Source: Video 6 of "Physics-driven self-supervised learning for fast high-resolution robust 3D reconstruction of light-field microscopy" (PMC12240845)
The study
The authors present SeReNet, a neural network that reconstructs 3D volumes from scanning light-field microscopy images, and apply it to several living samples, including zebrafish, worms and mice.

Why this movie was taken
It is the long-recording demonstration, following immune cells in the tails of living Tg(coro1a:EGFP;lyz:DsRed2) zebrafish larvae mounted in agarose at 3 days postfertilization, with or without a tailfin injury (incised without amputation in the Results; pinched with tweezers in the Methods). Neutrophils are labelled yellow and macrophages green. Two colours were recorded at 1 volume per second for 48 h. The movie has two parts after a title card; part I concerns cell migration in injured tails. In the last usable frame the injured larva is left and the non-injured larva right, each a 3D box with tracks coloured by time (blue to red, 0 to 172,800 s), a clock (days:hours:minutes:seconds) and volume count, above plots of neutrophil and macrophage counts. Playback is marked ×4320. The layout of earlier frames and the scale are unsure.

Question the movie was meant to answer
How do the number, position and movement of neutrophils and macrophages in the tail behave over two days, with and without injury?

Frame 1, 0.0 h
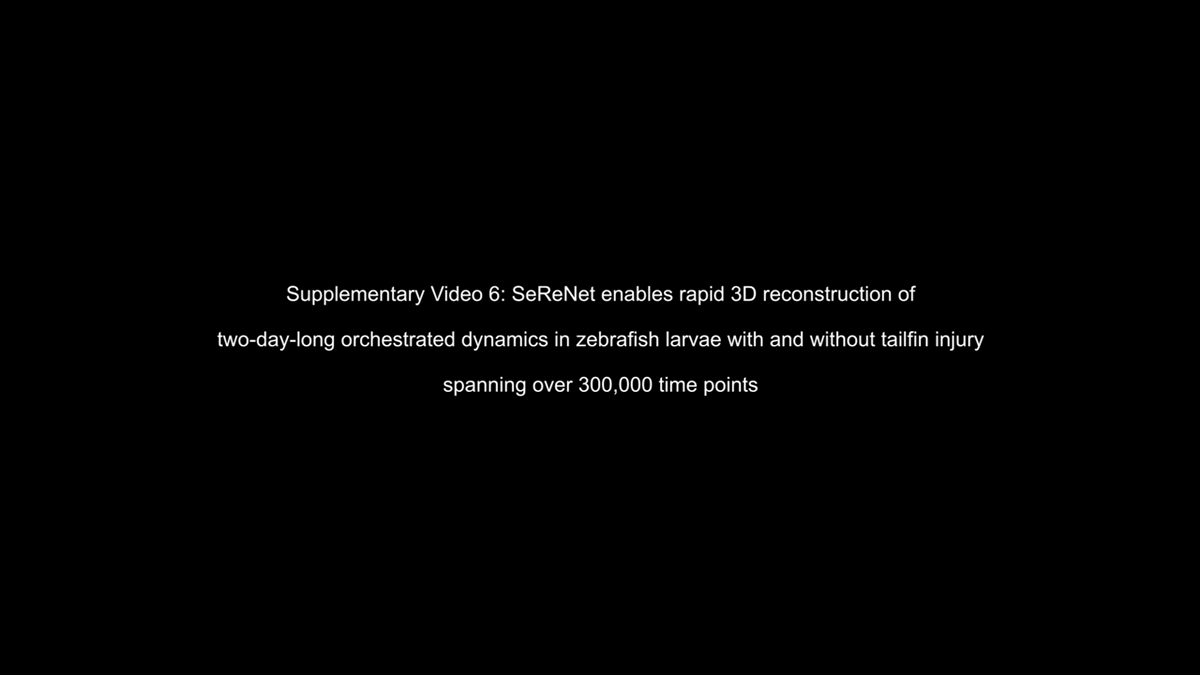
The system is the innate immune response in the tail of a 3-day-old zebrafish larva, an age at which adaptive immunity is not yet functional and neutrophils and macrophages carry the defence. Both cell types express coro1a:EGFP, coronin-1a being an actin regulator of leukocytes. Neutrophils also switch on lyz:DsRed2, so double-labelled cells are read as neutrophils and EGFP-only cells as macrophages, an assignment that is good but not absolute.

In other larval work, many of these cells reside in the caudal haematopoietic tissue, beneath the notochord, while some macrophages patrol the skin and fin fold. Damaged fin cells release hydrogen peroxide, ATP and lipid signals, and chemokines follow. Neutrophils crawl in within minutes to hours, then die or migrate away; macrophages often stay longer, clearing debris and supporting repair. The experiment asks whether that sequence appears over two days, with the uninjured larva showing baseline patrolling and developmental change in cell number.

No tissue is visible yet: this frame is a title card announcing larvae with and without tailfin injury. The starting cell numbers, their positions and any early recruitment therefore remain unknown, and the 0.0 h label cannot be taken as time since wounding.

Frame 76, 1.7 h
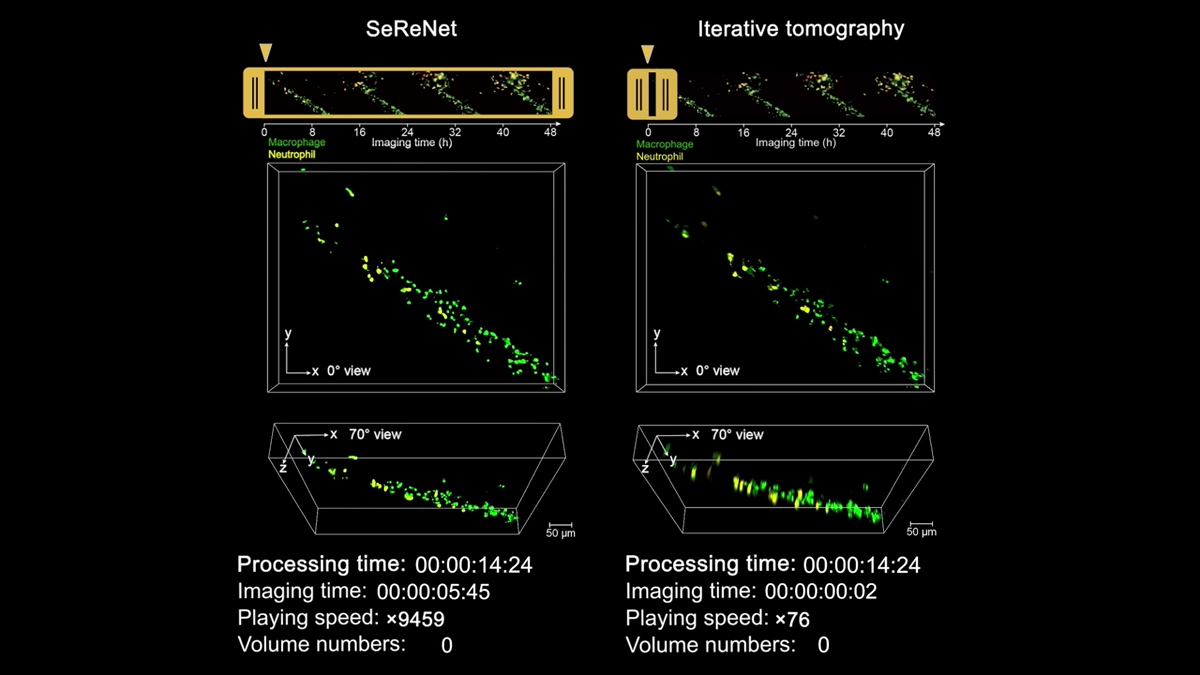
The tail's leukocytes begin mostly as a reservoir, with only a few cells dispersed beyond it. The frame's own clock reads under six minutes of imaging, so the 1.7 h label does not apply. Many macrophage-labelled cells and fewer neutrophils line up in a dense band along the tail, which fits the caudal haematopoietic tissue, although no anatomy is drawn. Some EGFP-only cells there may be immature myeloid cells that have not yet switched on lyz.

Neutrophils cluster where the band thins out, and a handful of both cell types lie beyond it, one neutrophil stretched as a crawling cell would be. The timeline thumbnails show leukocytes massing at this same end in later hours, so it is probably the wounded fin, and these may be the first arrivals or local patrollers. A single time point cannot show which.

Both panels show the same tail reconstructed two ways, so the depth-stretched cells in the tomography are not a change in cell shape.

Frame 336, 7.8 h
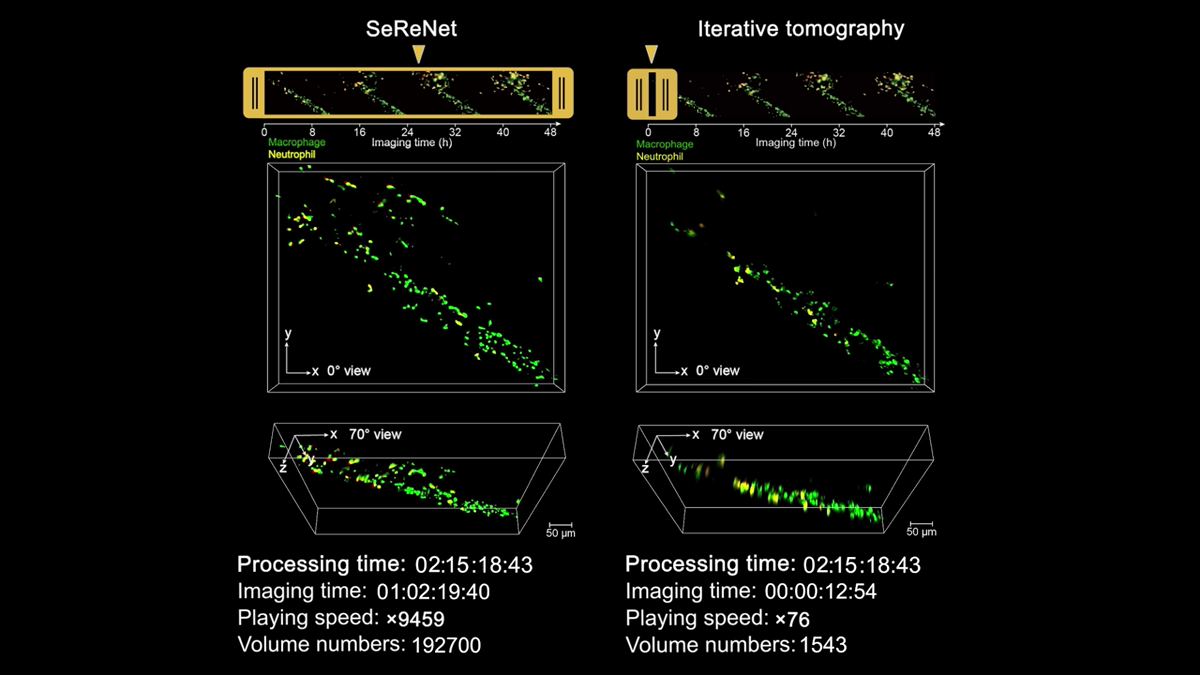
The tail's leukocytes spread from a reservoir-centred pattern into sustained occupation of the presumed fin region, over about 26 h on the movie's clock. At 4.5 h neutrophils still bunch near the end of the band. By 8.5 h several lie beyond it, and from 13 h macrophage-labelled cells become numerous to one side of the tip. At 26 h both types are scattered there, some elongated like crawling cells. Neutrophils leading and macrophages following fits wound recruitment, but individual paths cannot be traced across these hours-long gaps.

The band remains well populated, so newly made myeloid cells or arrivals from outside the field probably replace those leaving. Neutrophils persisting at 26 h suggest continuing cues or slow clearance; without the uninjured larva, developmental dispersal or mounting stress remains possible.

The two panels no longer match in time: tomography has reached only 13 minutes, when the pattern has barely changed, so this redistribution takes hours.

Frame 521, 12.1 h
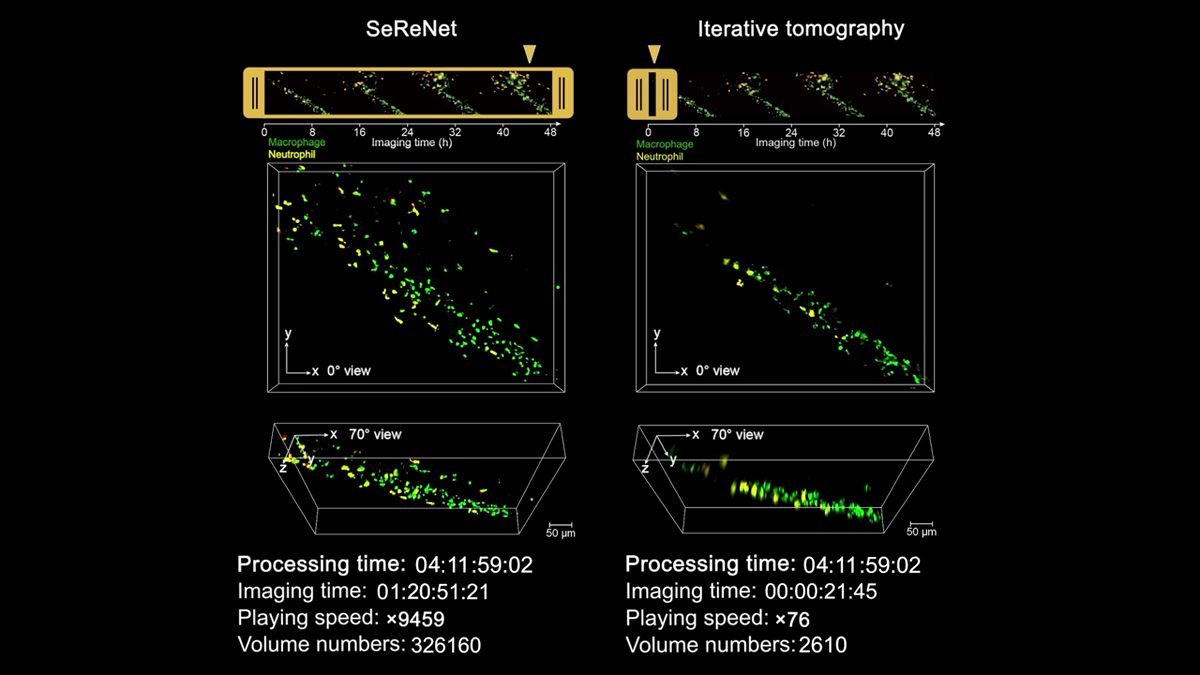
The tail's leukocytes stay mobilised from 26 to 45 h on the movie's clock, with no sign of a return to the starting pattern. Neutrophils and macrophage-labelled cells keep occupying the presumed fin region, and neutrophils there stay as numerous or become slightly more so, but their arrangement changes from view to view: neutrophils gather at the far tip near 42 to 43 h, spread, and gather there again near 44.5 h before looking looser at 45 h. That fluctuation suggests turnover and roaming around a persistently attractive region rather than fixed residence at one wound focus.

By 45 h the reservoir band is about a quarter broader and still full of EGFP-only cells, and neutrophils, some elongated, are more evident along its edge. They could be newly matured cells leaving, or wound neutrophils migrating back, as described in other larval injuries; without tracks, neither can be chosen. Accumulating DsRed2 in young EGFP-only cells could also add apparent neutrophils, and tail growth may widen the band.

Late neutrophils could reflect unresolved inflammation, developmental expansion or mounting stress; the uninjured larva must separate these.

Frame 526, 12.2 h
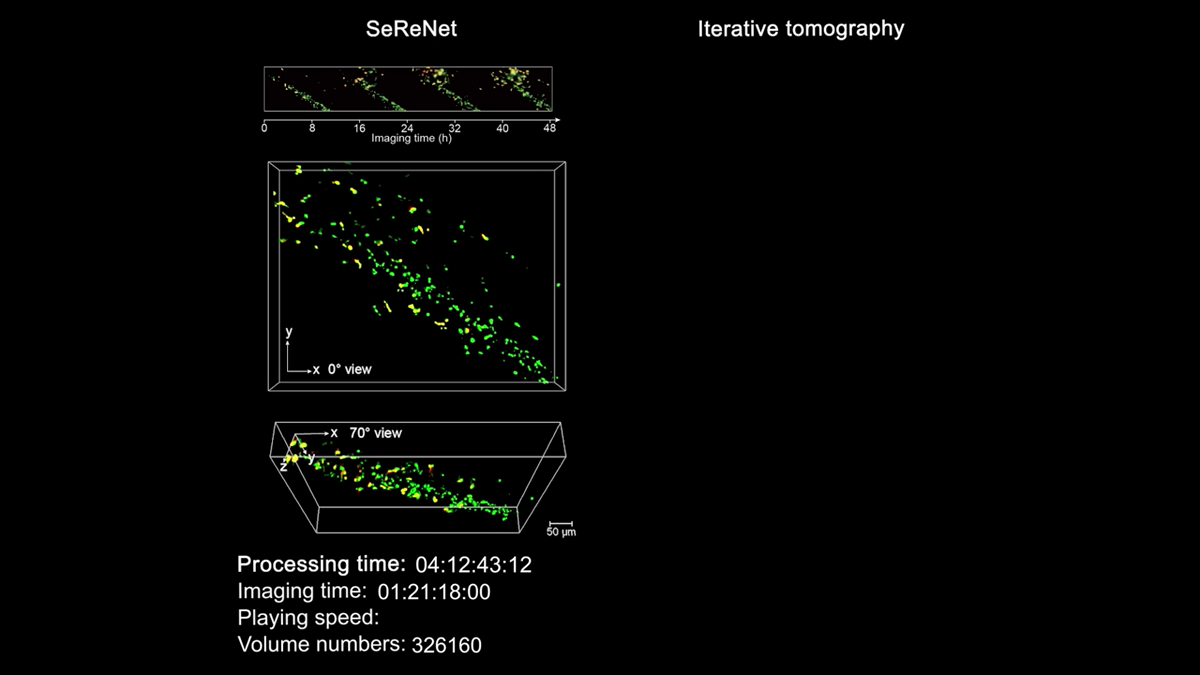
The tail's leukocytes keep a stable overall distribution while individual cells move within it. The clock advances about 27 min, to 45.3 h, although the volume counter is unchanged, so the exact gap is uncertain. Macrophage-labelled cells still fill the broad reservoir band, and both types still occupy the presumed fin region. Neutrophils have rearranged around the tip and along the band's edge, several of them stretched or bent like crawling cells.

This fits continued roaming better than a fresh wave of recruitment or a collective return. In other larvae, neutrophils crawl several micrometres per minute, enough to cross much of this region in the interval, so matching cells between the views would be unsafe. One rounded EGFP-only object far from the band stays put; it could be a sessile macrophage or bright debris.

The tomography's disappearance is a display change, not cell loss, and the uninjured comparison is still missing.

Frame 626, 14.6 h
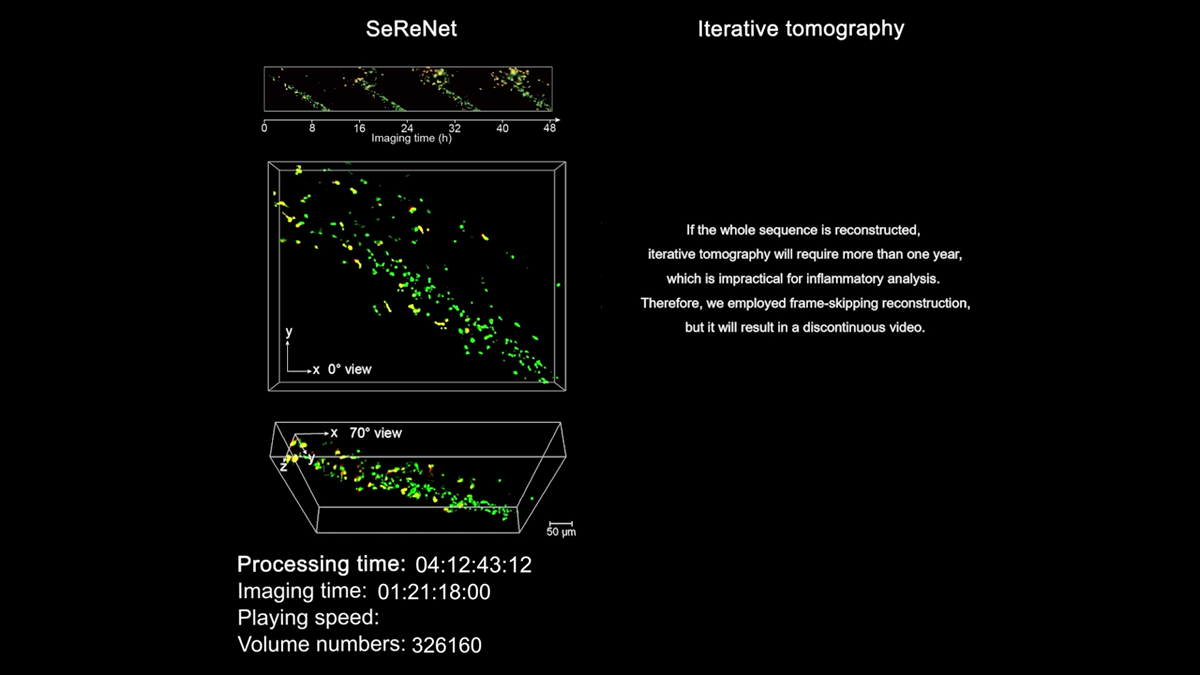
The leukocytes show no biological change here because playback is paused: the clock stays at 45.3 h, and every neutrophil and macrophage-labelled cell keeps its position and shape. This stillness is not arrested migration or resolved inflammation, and the rounded EGFP-only object gains no further support as a sessile cell. The volume count of 326,160 is exactly two per second for 45.3 h, as expected if each colour is counted separately, so this view's time is secure even though the gap before it is not.

The new caption says the tomography will skip frames, which matters for reading cell behaviour. Neutrophils crawling at several micrometres per minute, as in other larvae, could turn, reverse or swap places between widely spaced volumes. Jumps in that version would therefore not be bursts of speed, and only the dense sequence could separate cells leaving the reservoir from wound neutrophils migrating back.

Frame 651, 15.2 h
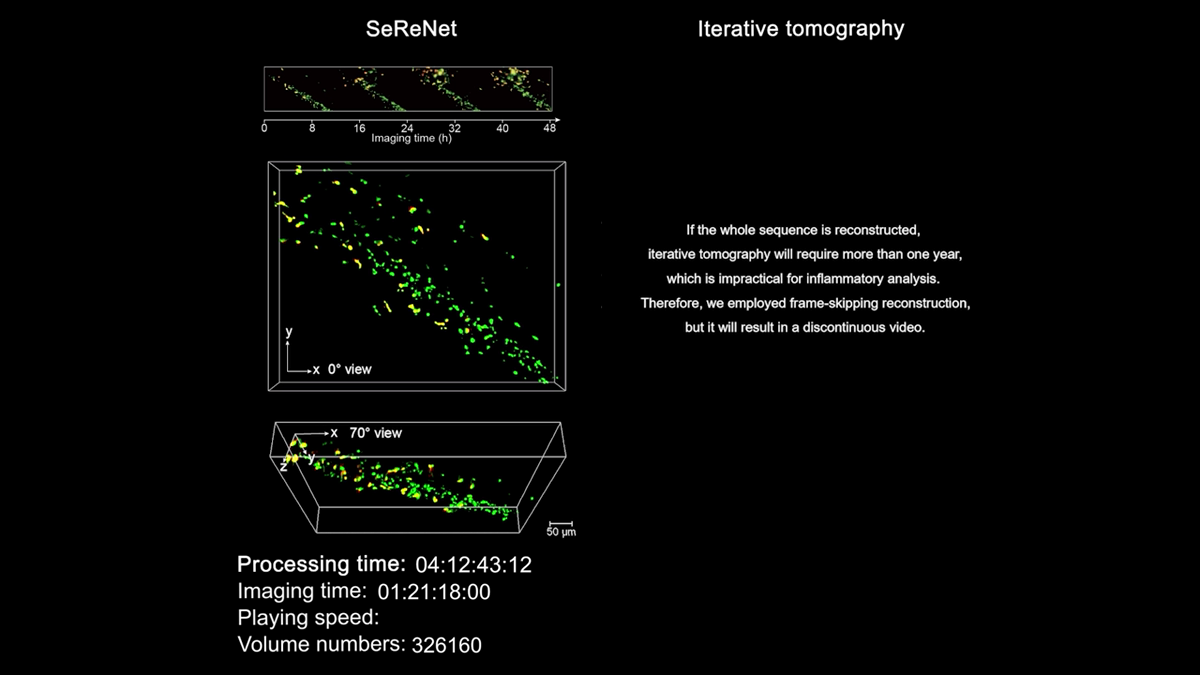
The leukocytes did not visibly change: the clock is still held at 45.3 h, and every neutrophil and macrophage-labelled cell keeps the same position and outline. The pause adds no elapsed biological time, so it says nothing about whether cells are slowing, staying at the presumed wound or leaving it.

The held volume remains a snapshot of a late, still-dispersed state, with macrophage-labelled cells filling the reservoir band and both cell types beyond it. The stretched neutrophils were probably crawling when it was captured, but their shape alone does not give their direction. Whether they were heading outward or returning, and whether this late occupation depends on injury, still needs the tracks and the uninjured larva.

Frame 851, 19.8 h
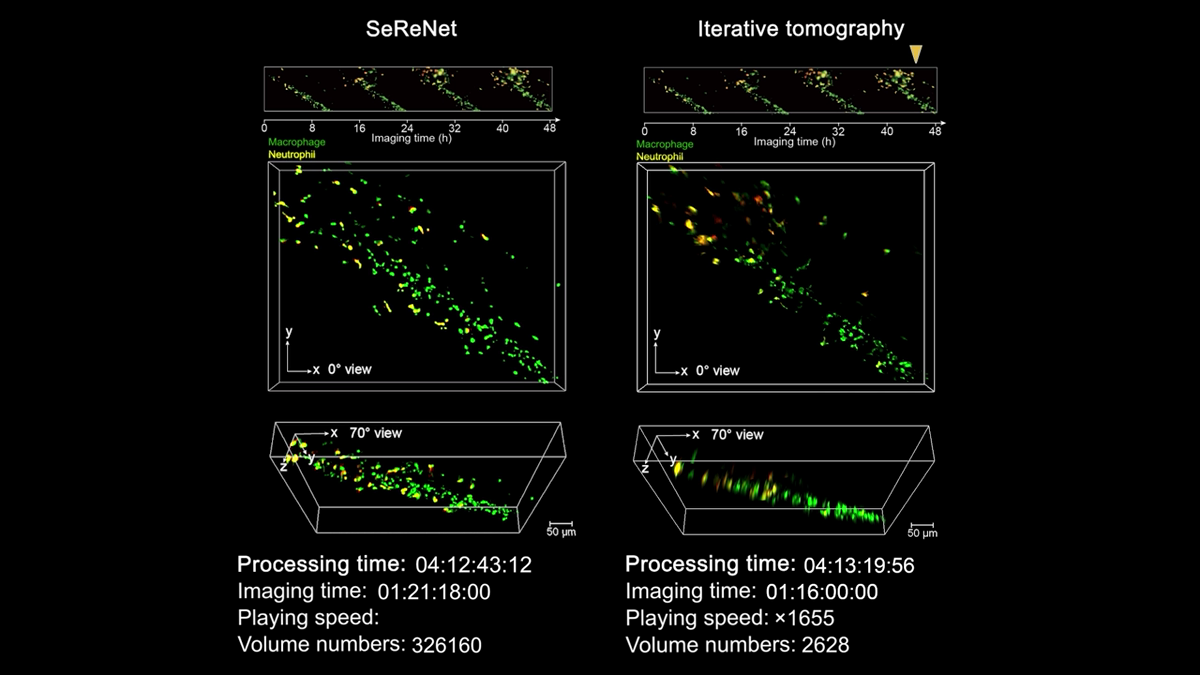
The leukocytes shown have been rewound: the same larva is replayed from 5 to 40 h on the tomography clock in five-hour steps, while the other volume stays held at 45.3 h. The second reconstruction supports the slow occupation of the presumed fin region. At 5 h neutrophils are still bunched where the band ends, and at 10 h only a few cells, mostly neutrophils, lie beyond it; by 15 h more neutrophils are there with some macrophage-labelled cells, which are more evident at 25 h. Both types remain to 40 h, when several neutrophils gather near the band's end.

That persistence probably reflects continuing cues and turnover, since views hours apart cannot show whether the same cells stay. The band looks patchy at 40 h, but the dense reconstruction drew it well filled at the same clock hour, so the gaps are more likely lost signal than a depleted reservoir. The oblique view should not be used for depth or cell loss: its 10 and 35 h patterns are identical and it already shows a crowded fin end at 5 h, so it is out of step with the clock. Injury dependence remains untested.

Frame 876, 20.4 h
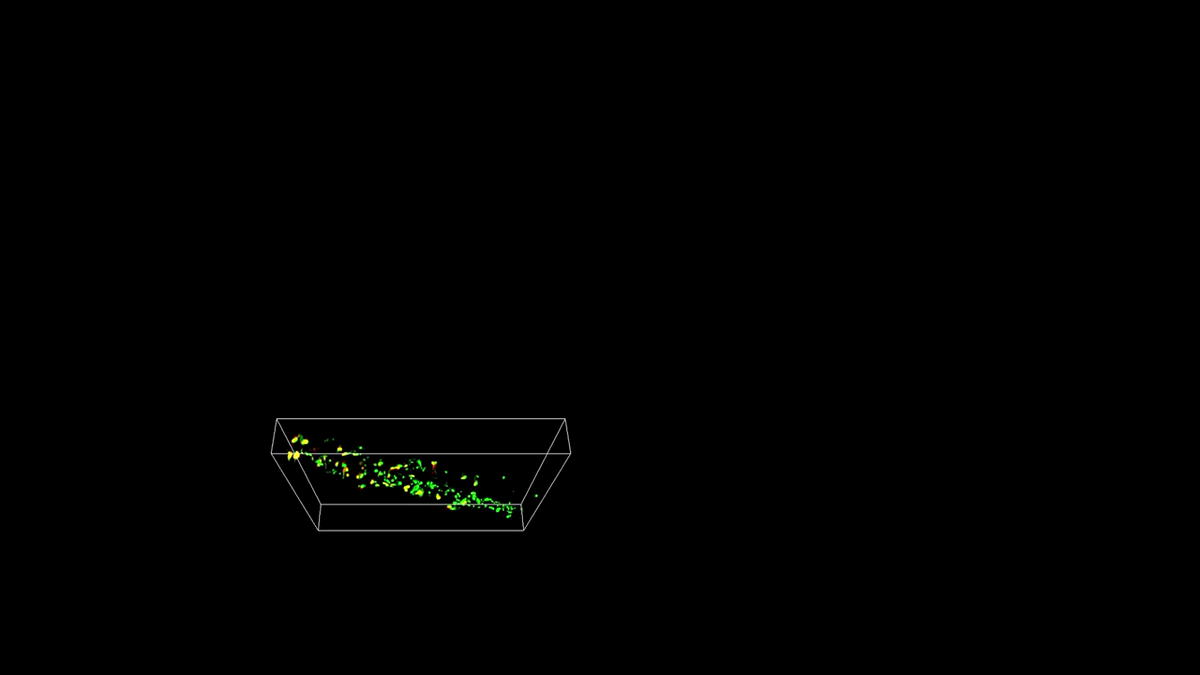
The neutrophils redistribute late in the recording rather than settling at one site. From 40 to 45 h on the tomography clock, the loose group near the band's fin-ward end thins. Neutrophils now sit at the far tip, and a separate cluster lies along the reservoir's flank. The other reconstruction, held at 45.3 h, also shows neutrophils at the tip and beside the band, so this arrangement is probably real. Roaming, reverse migration and release of newly matured cells could each populate the flank, and a five-hour step cannot tell them apart.

At 45 h the tomography again shows a sparser band than the other reconstruction does 18 minutes later, too short a time for a reservoir to refill, so the difference is unlikely to be depletion.

The remaining oblique view has no clock and keeps broadly the same arrangement of leukocytes, including the isolated EGFP-only object. It is probably the held volume, so it adds no evidence of movement, and injury dependence is still untested.

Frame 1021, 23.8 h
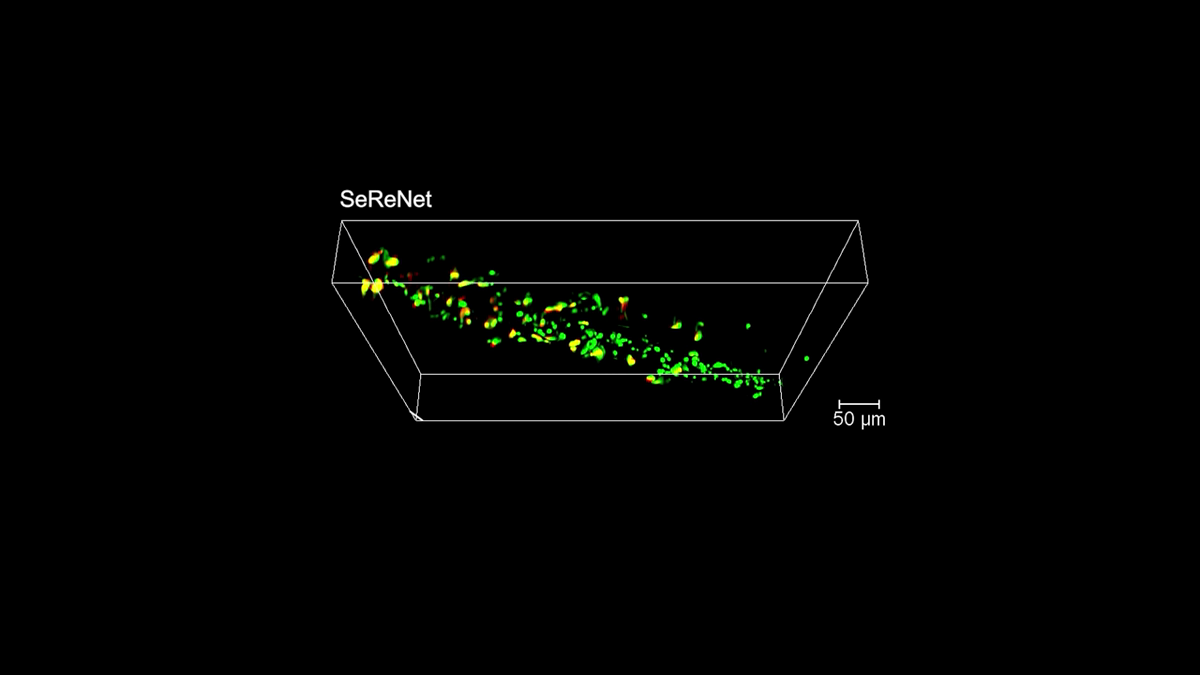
The leukocytes do not visibly change: this is one late volume, enlarged and shown in two reconstructions, so no migration or recruitment can be read from it. What it adds is a spatial snapshot. Four bright neutrophils sit in two pairs at the presumed fin end, others are scattered along the band, and the opposite end is packed with small EGFP-only cells. That gradient fits a haematopoietic reservoir supplying a periphery that neutrophils occupy, though probably not all the small cells are mature macrophages. By the scale bar, the population spans several hundred micrometres and many cell bodies are roughly 10 µm, as expected for leukocytes.

The main neutrophils appear in both reconstructions, so their late position is well supported. The tomography stretches them in depth and merges or dims small EGFP-only cells, so the sparser band I noted at 45 h is probably reconstruction loss rather than a depleted reservoir. A few ring-like EGFP-only profiles could be vacuolated macrophages, but one static view cannot establish that.

